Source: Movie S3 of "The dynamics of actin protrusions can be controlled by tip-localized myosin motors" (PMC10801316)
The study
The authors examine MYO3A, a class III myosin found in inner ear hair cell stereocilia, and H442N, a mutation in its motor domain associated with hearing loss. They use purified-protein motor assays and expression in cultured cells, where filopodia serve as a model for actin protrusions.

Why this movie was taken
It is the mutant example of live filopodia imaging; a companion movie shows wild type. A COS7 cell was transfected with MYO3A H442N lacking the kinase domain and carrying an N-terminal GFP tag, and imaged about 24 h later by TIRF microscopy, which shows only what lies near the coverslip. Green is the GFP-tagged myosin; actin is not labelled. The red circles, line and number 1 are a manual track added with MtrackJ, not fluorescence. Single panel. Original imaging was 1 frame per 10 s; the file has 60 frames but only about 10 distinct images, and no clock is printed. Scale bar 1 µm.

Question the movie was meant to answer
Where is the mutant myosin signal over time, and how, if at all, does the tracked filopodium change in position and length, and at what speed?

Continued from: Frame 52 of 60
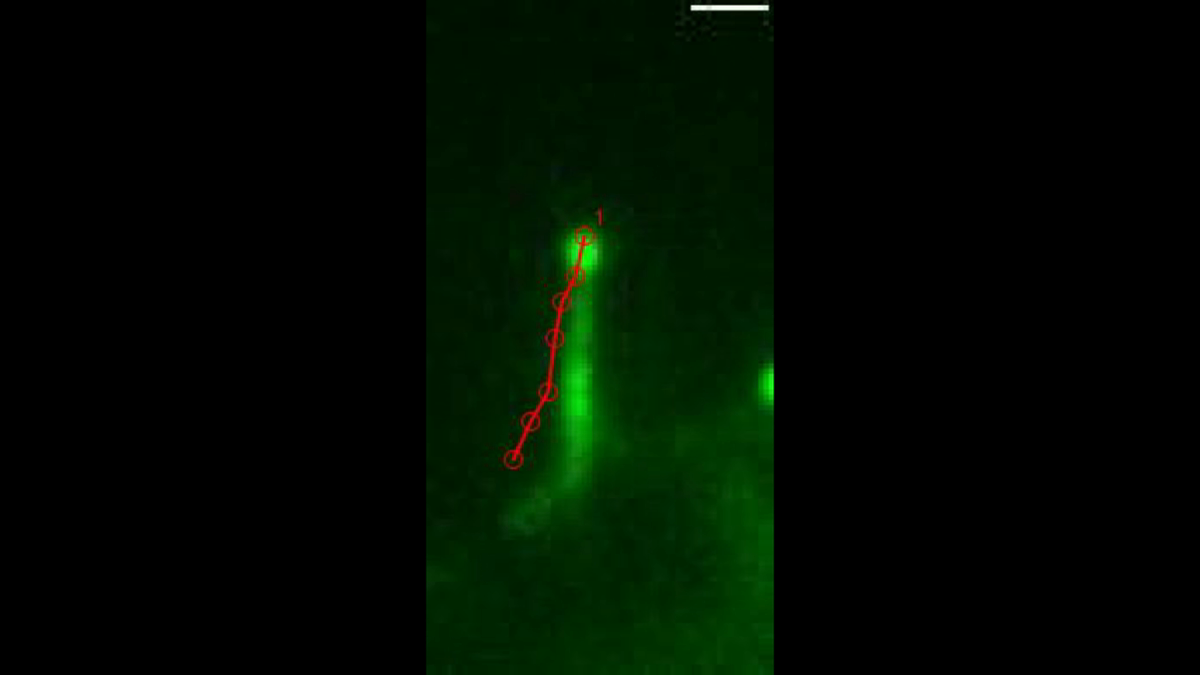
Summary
Filopodia are membrane fingers cored by actin bundles whose barbed ends face the tip. Actin assembly there drives extension, and MYO3A is known to walk toward barbed (plus) ends [PMC5992146]. Times assume ten acquisitions 10 s apart.

At 0 s (frame 1), H442N myosin sat in a bent patch beyond the cell margin. By 20 s (frame 10) the patch was straight and its leading end had advanced about 1 µm by the track. From 40 to 50 s (frames 22-28), the protrusion pushed out a faint, thin segment while the dense myosin pool stayed behind. A distinct tip spot was clear at 60 s (frame 34) and strengthened while the pool crept forward slightly, then dimmed from its rear (frames 40-52). Extension ran at about 30-50 nm/s for the first 60 s, then about 20 nm/s.

The likely picture is tip actin assembly, with some mutant motors moving up the shaft and being retained at the tip. Actin and single motors were not seen, and changing TIRF depth or bleaching could alter brightness.

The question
The movie answers this partly. H442N myosin reaches and stays at the tip, but much of it also occupies the shaft: a patch (frame 1), a pool lagging behind the tip (frames 22-28), then a tip spot plus a thinning pool (frames 34-52).

The tracked tip moved about 3 µm in roughly 90 s, averaging about 34 nm/s. The visible myosin zone lengthened from about 1 to over 3 µm, and its rear held nearly still through frames 10-28, so most motion is probably elongation. Straightening and a sideways shift of about half a micrometre toward the cell contributed some. True length is uncertain because diffuse signal from the cell meets the shaft partway along, not at its rear end. In the companion wild-type movie, myosin forms a compact tip spot early on with a nearly dark shaft, and the track covers about 3 µm in some 310 s (roughly 9 nm/s). This mutant example is thus not slower, but one filopodium of each cannot show what H442N does to extension.

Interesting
First, the myosin separates into a lagging pool and a tip spot (frames 28-52), which the wild-type example does not show. Slow or intermittent motor movement, followed by retention at barbed ends, could produce this. The tip and outer shaft gain no more than about a third of the signal the pool loses over frames 34-52, so much of the pool probably detaches, bleaches or leaves the TIRF layer. Moderately confident about the separation, less about transfer. Photoactivating the pool, with an actin or membrane label, would show whether its motors reach the tip.

Second, extension slows while tip myosin builds up (frames 34-52), so tip amount alone does not set speed here. Perhaps actin supply or membrane tension becomes limiting, or slower growth lets motors catch up. Low confidence from one filopodium. Correlating tip intensity with speed across many wild-type and mutant filopodia, with actin labelled, would test it.

Third, a second bright accumulation near the cell margin moves little after a small early shift, yet brightens severalfold from frame 22 on. It could be a non-growing tip collecting motors, meaning mutant enrichment does not guarantee extension, or an adhesion-associated cluster. Low confidence, because the image edge cuts it off and it may be sliding into view. Wider fields with actin and adhesion markers would distinguish these.

